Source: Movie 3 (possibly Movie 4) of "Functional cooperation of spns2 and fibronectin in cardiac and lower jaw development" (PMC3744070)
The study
The authors use zebrafish mutants and morpholino knockdown to examine how the lipid mediator sphingosine-1-phosphate (S1P), its transporter Spns2, its receptors S1PR1 and S1PR2, and the cell adhesion molecule fibronectin act in heart and lower jaw development.

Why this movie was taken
Others had reported circulation defects after s1pr1 morpholino knockdown, so the authors made s1pr1 knockout fish with TALENs and filmed blood circulation in a wild-type embryo (Movie 3) and an s1pr1 mutant embryo (Movie 4), both stated to be 28 hours post-fertilization. This file is one of the two; which genotype is uncertain. It is a single panel that appears to be transmitted light, with no visible fluorescent marker. There are 29 frames; frame interval, scale and orientation are not given.

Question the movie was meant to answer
What does blood circulation look like in this embryo, for comparison between wild type and s1pr1 mutant?

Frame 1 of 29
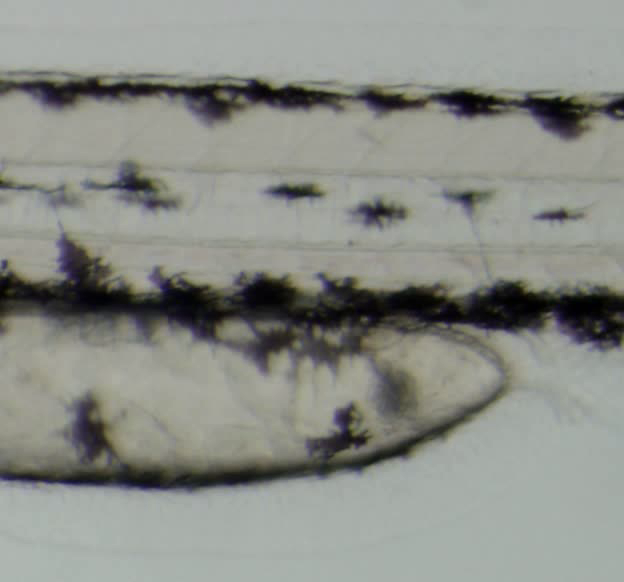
This is the trunk of a living zebrafish embryo at the rear end of its yolk extension, which tapers toward the tail just ahead of the fin fold. The notochord runs lengthwise as a pale rod between two fine boundaries, flanked by segmented muscle with faint oblique somite borders. Melanophores have spread along the dorsal, lateral and ventral stripes. That is heavy pigmentation for the stated 28 hours, so the embryo may be somewhat older.

In zebrafish, the heart drives red cells tailward through the dorsal aorta, just beneath the notochord, and they return through the caudal and posterior cardinal veins below it. Both should lie between notochord and yolk, where the tissue has a faint pinkish cast that could be haemoglobin, although ventral melanophores hide much of the venous path.

Endothelial cells carry S1PR1, which in other work stabilises vessels. The experiment asks whether losing it genetically stops circulation, as knockdown had suggested. Passing red cells would show that the heart pumps and the vessels are open.

The trunk looks straight and well formed, without obvious haemorrhage or swelling. A still cannot show flow. Nothing in the anatomy reveals the genotype, but the paper's two preceding files show the single heart and the paired hearts listed as Movies 1 and 2, so by order this is probably Movie 3, the wild type.

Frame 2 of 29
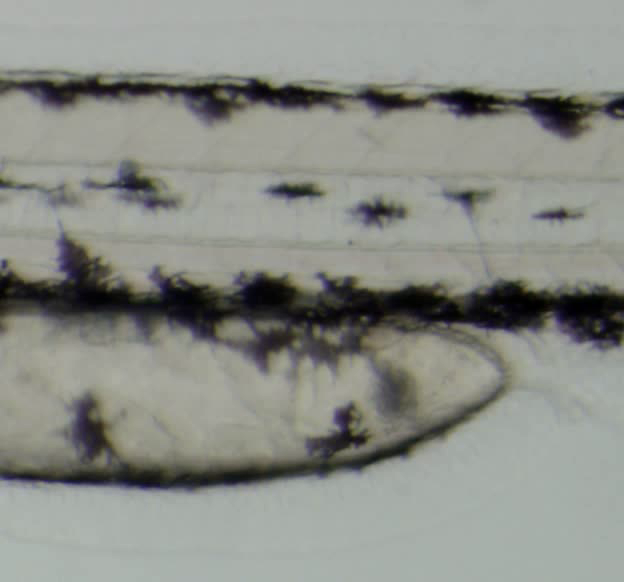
Red cells in the dorsal aorta have probably been replaced or blurred together over this interval. The few small dark spots that lay beneath the notochord one frame ago are gone, and the strip changes about six times as strongly as the dorsal muscle, well beyond the flicker elsewhere. A stalled column should have kept its spots.

The trunk itself holds still: somites, notochord and melanophores keep their pattern apart from a very slight shared shift, so no twitch stirred the strip. The fish is probably anaesthetised or mounted.

No red cell can be followed from one frame to the next. Peak aortic speed reaches about 2.5 mm per second at 48 hours in other embryos (PMC1955438), so cells can cover many of their own lengths between video frames and leave only a changing pattern. Compression can also erase such low contrast, so one interval does not settle flow. Two faint dark patches beside the notochord near the tail lie where intersegmental vessels would rise from the aorta, and may be single cells in them.

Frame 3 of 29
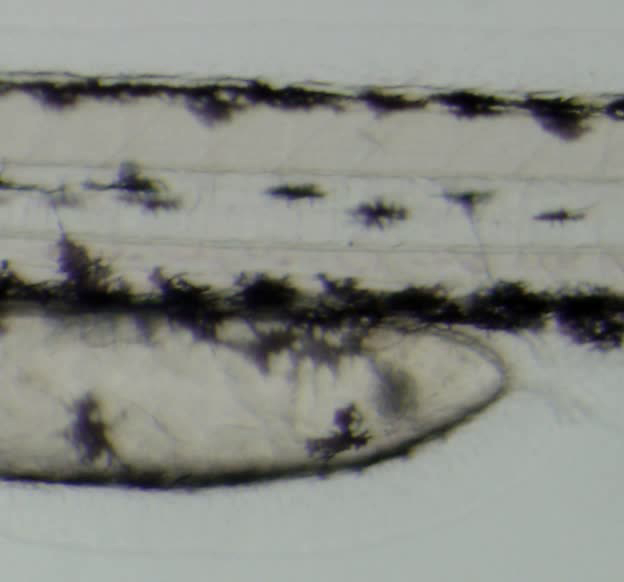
Red cells are probably passing along the dorsal aorta. About half a dozen compact dark spots now stand out beneath the notochord, where the strip was smooth one frame ago, while the dorsal muscle shows none. Each is roughly an eighth of a somite long, a size that fits one or two red cells. The change across the strip is again about six times that in the muscle, so background flicker does not explain it.

The spots do not repeat an earlier arrangement, so no direction or speed can be read. Compression may still decide how sharply each frame keeps them.

The muscle is not contracting: notochord, somite borders, melanophores and yolk extension keep their spacing and share only a very slight common shift. The melanophores, including the one whose thin process reaches from the lateral stripe toward the ventral stripe, also keep their shape, as expected if only a short time separates frames. Moving cells would mean a beating heart and an open aorta.

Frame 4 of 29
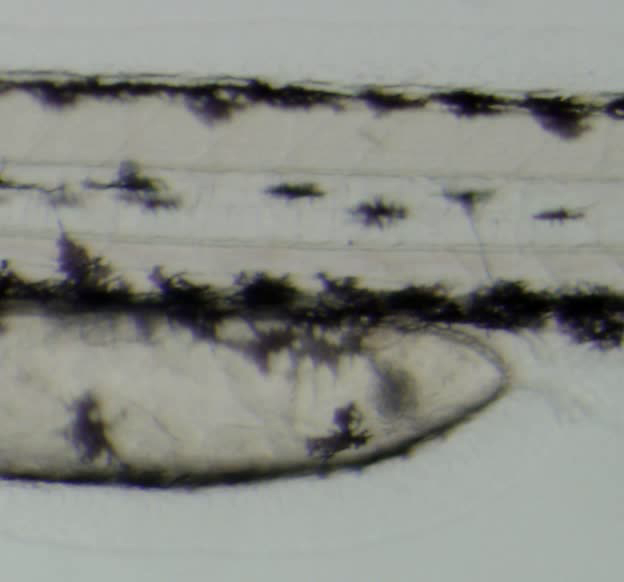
The red cells that probably fill the dorsal aorta have lost their separate outlines. Most of the spots beneath the notochord have gone, leaving two broader, fainter patches, yet the strip still varies several times more than the dorsal muscle. Static detail in the dorsal somite borders sharpens slightly in the same frame, so the picture did not simply lose focus; cells may have moved on or merged into a streak, and compression may have smoothed what changes fastest. I would not read it as a pause between heartbeats.

The aortic strip is crossed by oblique somite borders, so any red cells are being viewed through ventral muscle. With haemoglobin in a thin column of cells as the only natural contrast, even brisk flow can look faint here. A small dark patch also sits beside the notochord near the tail, where an intersegmental vessel would leave the aorta.

The muscle remains relaxed, and the melanophores keep their shape, including the long process reaching toward the ventral stripe.

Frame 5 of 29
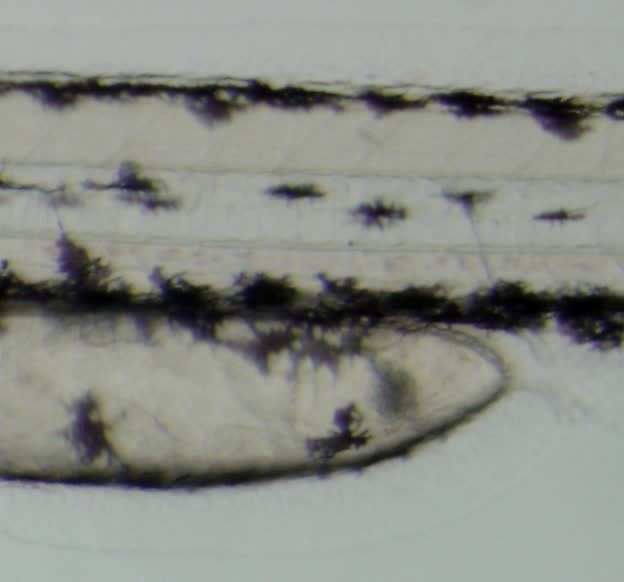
Red cells are probably passing through the dorsal aorta. Small pinkish specks stand out in the strip just beneath the notochord, along much of the visible trunk, and there are more of them than in any earlier frame. The melanophores hold their positions, so a body twitch does not explain it, and the pinkish tint fits haemoglobin seen through the overlying ventral muscle.

Faint single patches also darken within the dorsal muscle, each in line with a path that would run from the aorta to the back once per somite. They may be lone cells in intersegmental vessels. A darker patch in the gap above the ventral melanophores lies where the vein should run.

The specks cannot be matched to earlier ones, so direction and speed remain unknown. They have been distinct in frames 1, 3 and 5 and smoothed in between, which points to compression treating alternate frames differently and not to the heartbeat. Circulating cells would mean a working heart and an open aorta, but would not by themselves identify this embryo as wild type, since the s1pr1 mutant may also circulate blood.

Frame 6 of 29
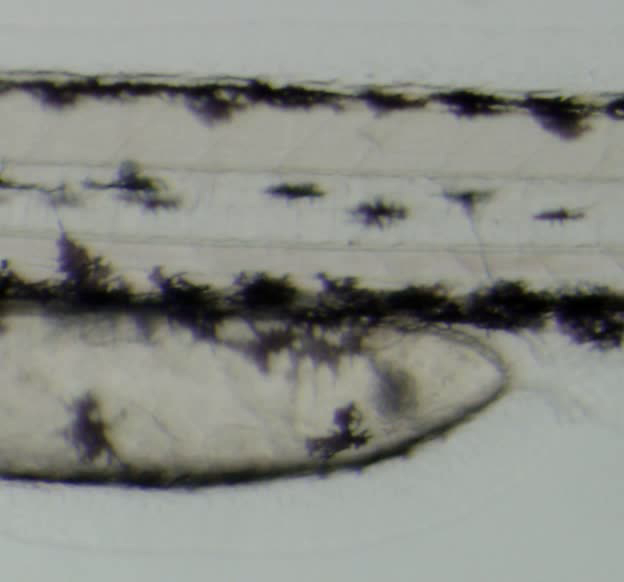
A red cell has probably entered an intersegmental vessel. A dark streak has appeared within the dorsal muscle toward the head, drawn out from back to belly along the line where such a vessel climbs between two somites, and it was absent one frame ago. The muscle around it is unchanged and relaxed, so this is not a twitch or general flicker.

In the dorsal aorta the separate pinkish specks have gone, leaving a smooth, faintly tinted band with one lengthwise smear. Cells stalled in the aorta should have stayed put, as the melanophores and somite borders do, so the loss fits moving cells better than a static column. Compression has probably done the smoothing: specks were distinct in frames 1, 3 and 5 and smoothed in 2, 4 and 6, and the companion movie of the other embryo loses its specks on the same frames, so the alternation is not this heart's pulse.

Direction and speed are unread. Red cells leaving the aorta for the segments would mean that the smaller vessels are open too.

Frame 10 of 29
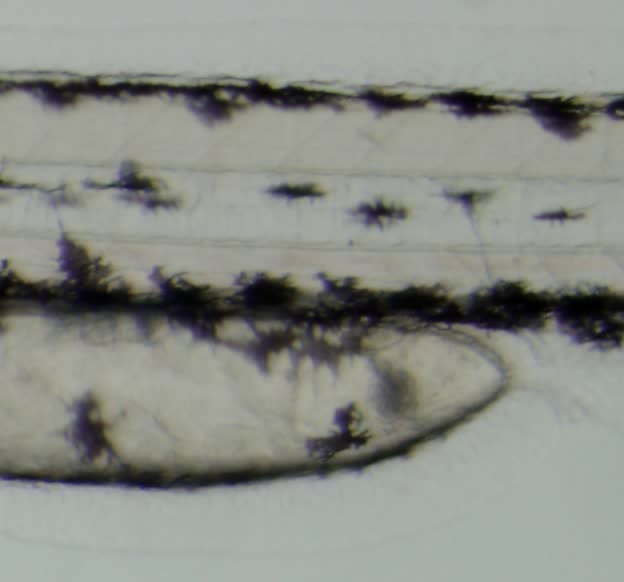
Red cells are moving through the dorsal aorta and, one at a time, through intersegmental vessels. In the aortic strip, distinct pinkish specks return in frame 7, thin out in frame 8, are most numerous in frame 9 and thin again by frame 10. Each arrangement is new, while melanophores and somite borders hold position, so a stalled column is unlikely.

Single dark patches also come and go in the dorsal muscle: in frame 7 at two neighbouring somites and fainter toward the tail, then at other levels in frames 9 and 10. They fall on lines running from the aorta toward the back, one per segment, and the muscle between those lines stays clean. That is where intersegmental vessels lie, so these are probably lone red cells crossing the trunk wall.

The alternation of sharp and smooth frames is probably compression, since the companion embryo's movie shows it on the same frames. No cell can be matched across frames, leaving direction, speed and pulse unknown. Flow implies a pumping heart and an open aorta.

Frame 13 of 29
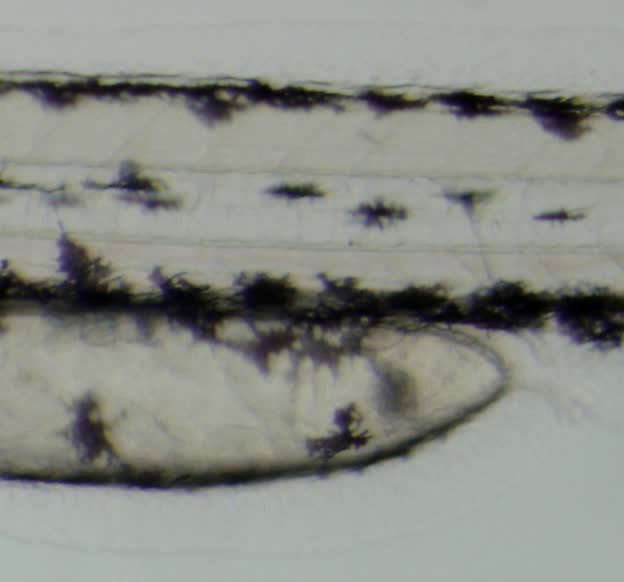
Red cells still pass through the dorsal aorta, and some are probably returning in the vein beneath it. Pinkish patches take up new arrangements under the notochord in frames 11 and 12 and thin out in frame 13, leaving most of the strip evenly tinted. A stalled column should have kept its pattern, as the somite borders and melanophores do.

In frame 11, two dark patches, one clearly pinkish, appear lower down, in gaps between the ventral melanophores, and have gone by frame 12; another shows in one of the same gaps in frame 13. This is the level of the caudal or posterior cardinal vein, so they are probably venous red cells glimpsed between pigment cells. Patches on the lines of intersegmental vessels recur in frame 13.

The alternation of sharp and smooth frames slips here, with neither frame 11 nor 12 clearly sharper. It slips at the same point in the companion movie, which again points to video coding and not to the supply of cells with each heartbeat. Direction and speed remain unknown.

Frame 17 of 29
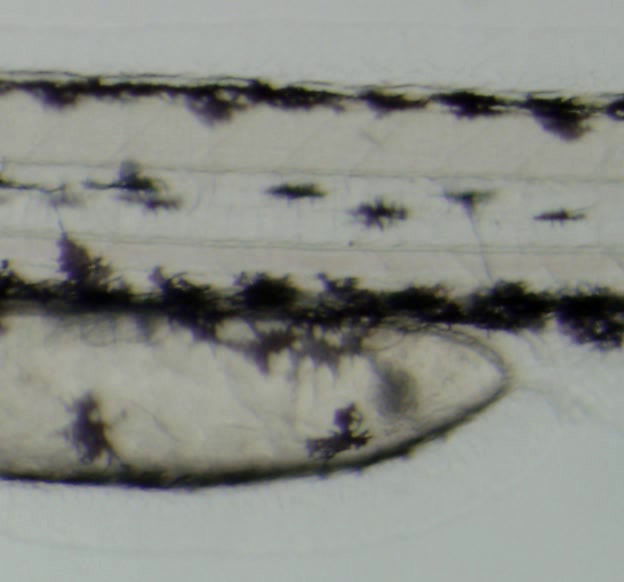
Red cells continue to move through the dorsal aorta. Specks are visible beneath the notochord in frame 14, nearly lost in frame 15, distinct again in frame 16 and smoothed in frame 17. No arrangement repeats, while the melanophores and somite borders keep their pattern, so a fixed clump does not fit. The smooth frames need not be pauses, because sharp and smooth frames alternate as they do in the companion movie.

Intersegmental vessels carry single cells. In frame 16 a dark patch, longer along the vessel than across it, lies within the dorsal muscle near the middle of the visible trunk. It is still at almost the same level in frame 17, fainter, so the cell is probably slow, although compression may simply have carried the image over. Another patch appears on the vessel line nearest the tail in frame 17.

The venous path also darkens briefly between ventral melanophores, at one gap in frame 15 and another in frame 17, as passing cells would. Direction and heartbeat rhythm remain unread, and the muscle stays relaxed.

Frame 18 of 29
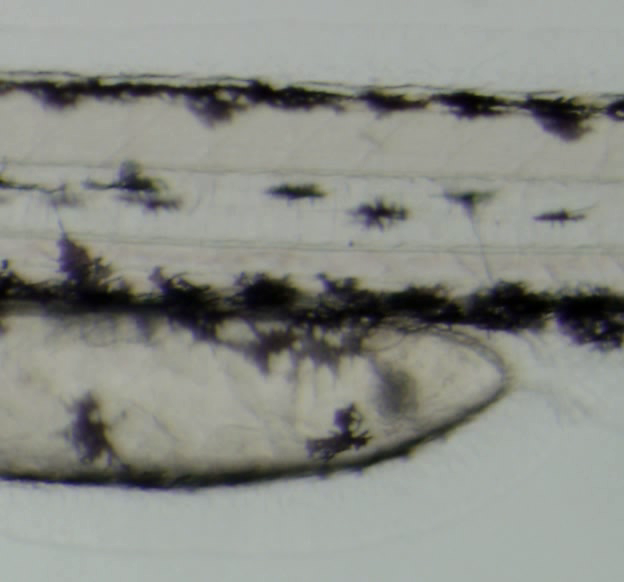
Red cells fill much of the dorsal aorta toward the head: a nearly continuous run of dark, pinkish patches lies beneath the notochord, where the strip was smooth one frame ago, with fainter specks toward the tail. The path as a whole is darker and slightly pinker than in the preceding frames, as if more haemoglobin lay in it.

Several intersegmental vessels show cells at once. Dark patches appear in the dorsal muscle on several vessel lines, including one close to the back in the vessel that held a patch one frame ago, which could be the same cell. The muscle between the lines stays even and the melanophores and somite borders hold position, so no contraction produced them. Darkening in gaps between the ventral melanophores suggests venous cells as well.

Fine texture in the fin fold also sharpens in this frame, so the video is recovering detail it had smoothed, and the return of the specks does not time a heartbeat. No cell in the aorta can be matched to an earlier one, so direction and speed remain unread.

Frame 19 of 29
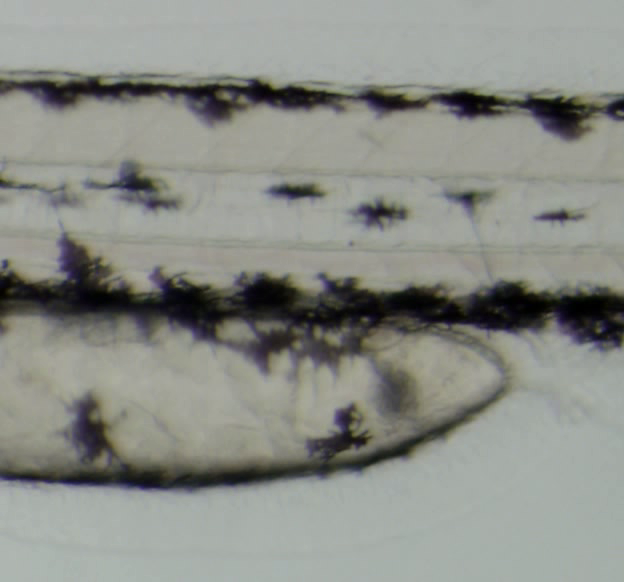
Red cells are probably still streaming through the dorsal aorta, although they no longer appear separately. The patches beneath the notochord have merged into a smoother, lengthwise band, and that path stays as pink and nearly as dark as one frame ago, so the haemoglobin has not left it. Fast cells could blur along the vessel like this, and compression that smooths alternate frames would do the same. Fine texture in the fin fold does not soften, so a loss of detail over the whole picture is not the explanation.

The several cells seen in the intersegmental vessels are mostly gone from their places, leaving one faint patch in a vessel toward the head. Static tissue would not empty like that within a frame. A patch at the level of the vein shows in a gap between ventral melanophores.

The muscle stays relaxed and the melanophores keep their shape, including the long process reaching toward the ventral stripe. Neither direction nor pulse can be read.

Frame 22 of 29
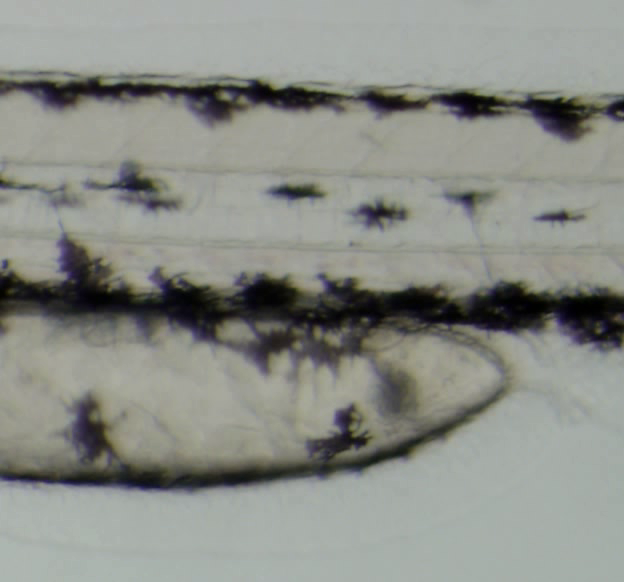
Red cells are moving through the dorsal aorta. In frame 20, many distinct specks line the strip beneath the notochord. They give way to a few lengthwise smears in frame 21 and to another set of distinct specks, differently placed, in frame 22. The somite borders and the fine melanophore process crossing this strip barely change in sharpness between these frames, so the specks are not static detail being restored, though compression probably smooths the frame in between.

A stalled column should have kept its pattern, as the relaxed muscle and melanophores do. The changing specks fit haemoglobin-bearing cells that are replaced between frames, which requires a beating heart and an open aorta. In frame 22, a large dark patch also lies beside the notochord near the tail, at the foot of an intersegmental vessel, and a weaker one lies in the muscle on another vessel line, as cells taking these side branches would.

Between the ventral melanophores, the venous path darkens at one gap in frame 21 and another in frame 22. No speck can be matched across frames, so direction, speed and pulse remain unread.

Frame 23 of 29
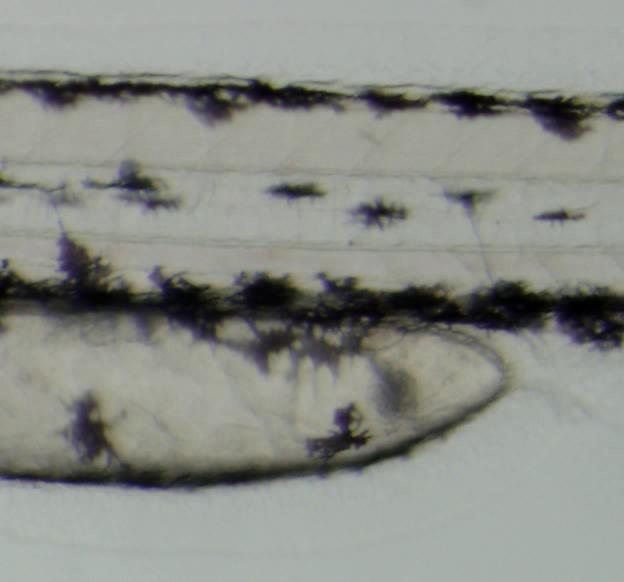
The intersegmental vessels carry the clearest red-cell signal in this frame. A faintly pinkish dark patch lies in the dorsal muscle near the middle of the trunk, where one such vessel crosses the upper edge of the notochord, and it was not there one frame ago. A second patch lies in the aortic strip near the foot of the same vessel, where cells would pass or turn off. The neighbouring muscle stays even, so a twitch or fixed tissue colour does not explain them.

Elsewhere in the dorsal aorta the specks have faded into a smooth tint along most of the strip. The fine melanophore process crossing it stays crisp, and the smoothing falls on the same alternate frames as before, so compression has probably averaged away the changing cells while keeping steady edges. The fading does not show that the aorta emptied.

The muscle stays relaxed and the melanophores keep their shape. Aortic flow rests on the earlier recurrences; direction and speed cannot be read from this frame.

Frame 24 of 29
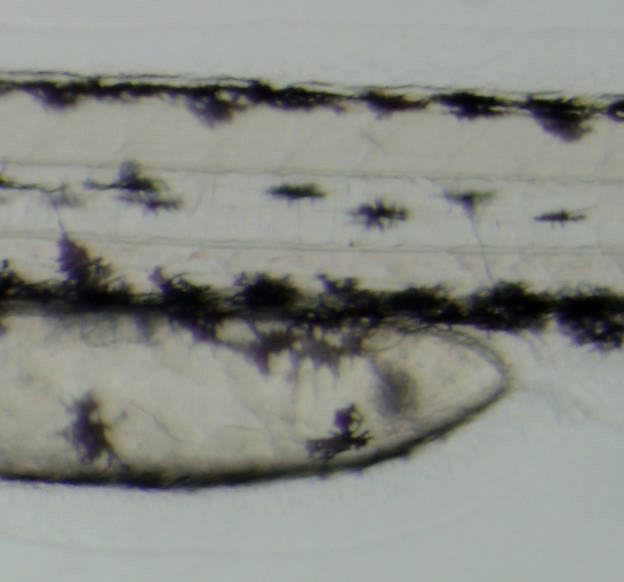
Red cells again appear separately in the dorsal aorta. Several distinct specks lie along the strip beneath the notochord, including beside the fine melanophore process, in place of the smooth tint of one frame ago. The strip changes about six times as strongly as the dorsal muscle, beyond ordinary flicker, and the patch that stood at the foot of the mid-trunk intersegmental vessel is gone from there.

That vessel now holds a small, sharp dark patch beside the notochord, just dorsal to the aorta, and a weaker one higher in the muscle where the pinkish patch lay before. The lower patch could be a cell that has just left the aorta, or one that has come down the vessel toward the vein; one frame cannot tell an arterial from a venous branch. Dark patches also show in the venous path between ventral melanophores.

The somite borders, notochord and melanophores share only a very slight common shift, so the trunk muscle did not contract locally and stir the strip. Direction, speed and pulse remain unread.

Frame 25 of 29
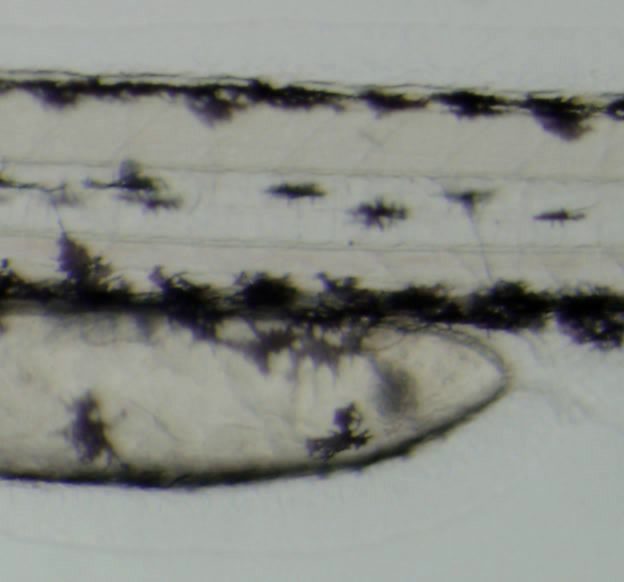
Red cells in the dorsal aorta have blurred out again, leaving a smooth, faint haemoglobin-like tint beneath the notochord with only a few weak patches. This falls on one of the alternate frames that compression smooths, so it is no evidence of a pause or of an emptied vessel. The oblique somite borders crossing the strip look no clearer than before, so nothing was unmasked by cells leaving it.

Cells remain visible elsewhere. A dark patch has appeared in the dorsal muscle toward the head, on the line of an intersegmental vessel, while the sharp patch beside the notochord in the mid-trunk vessel has gone. The venous path also darkens at one gap between ventral melanophores toward the tail. These brief, separate appearances fit single cells passing through different vessels.

The muscle stays relaxed and the melanophores keep their shape, so the changes are confined to the vessels. No cell can be followed from the previous frame, and direction, speed and pulse remain unread.

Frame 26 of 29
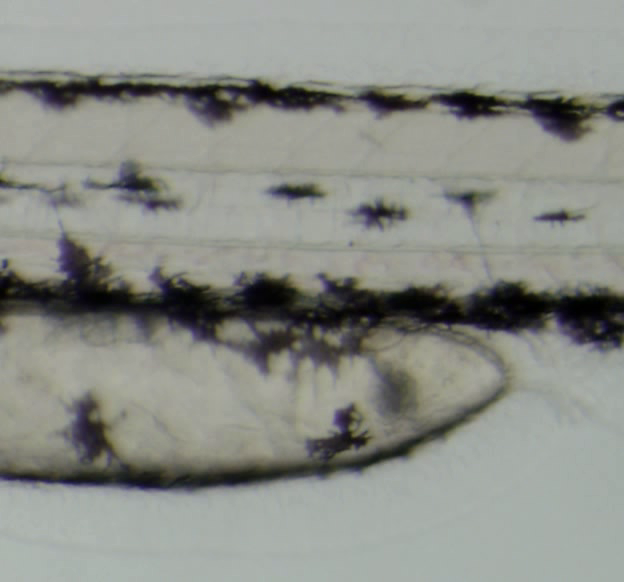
Red cells are in the dorsal aorta: pinkish specks have returned along much of the strip beneath the notochord, on both sides of the fine melanophore process, in the largest number so far. Only a smooth tint remained there one frame ago. The melanophores and somite borders keep their positions, so no twitch brought the specks into view, and the dorsal borders look no crisper, so this is not a general recovery of detail.

The specks form a new arrangement and do not restore an old one, which favours moving cells over a standing column. How sharply they show still depends on compression, which spares this frame as it spared every second one before it.

Single dark patches also lie in the dorsal muscle on the lines of intersegmental vessels, one near the back in the middle of the trunk and others toward the head, with another beside the notochord. The muscle between the lines stays clean. Direction, speed and pulse remain unread, and blood in these vessels would not by itself distinguish wild type from s1pr1 mutant.

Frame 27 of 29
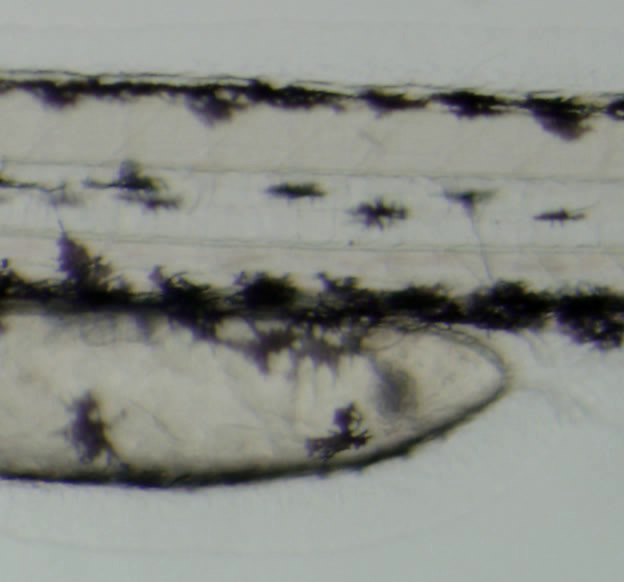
A red cell probably occupies the mid-trunk intersegmental vessel: a long dark streak, stretched from back to belly, lies in the dorsal muscle where a smaller patch sat one frame ago. Another dark patch has appeared two somites farther toward the tail, on the line of its own vessel, and fainter ones mark other segments. The streak follows the vessel's course, as a deformed or moving cell in a narrow tube would, and the muscle around it is unchanged.

In the dorsal aorta the specks have given way to a few broad smears drawn out along the body axis, close under the notochord. Fast cells streaming along the aorta could blur lengthwise like this, and a clump fixed in place should have kept its patchy shape. The dorsal somite borders stay practically as sharp, so the whole picture did not soften, but compression of changing detail could still merge neighbouring cells.

The smears cannot be matched to earlier specks and give no direction, speed or pulse. The trunk makes only a very slight common shift, with no local muscle contraction.

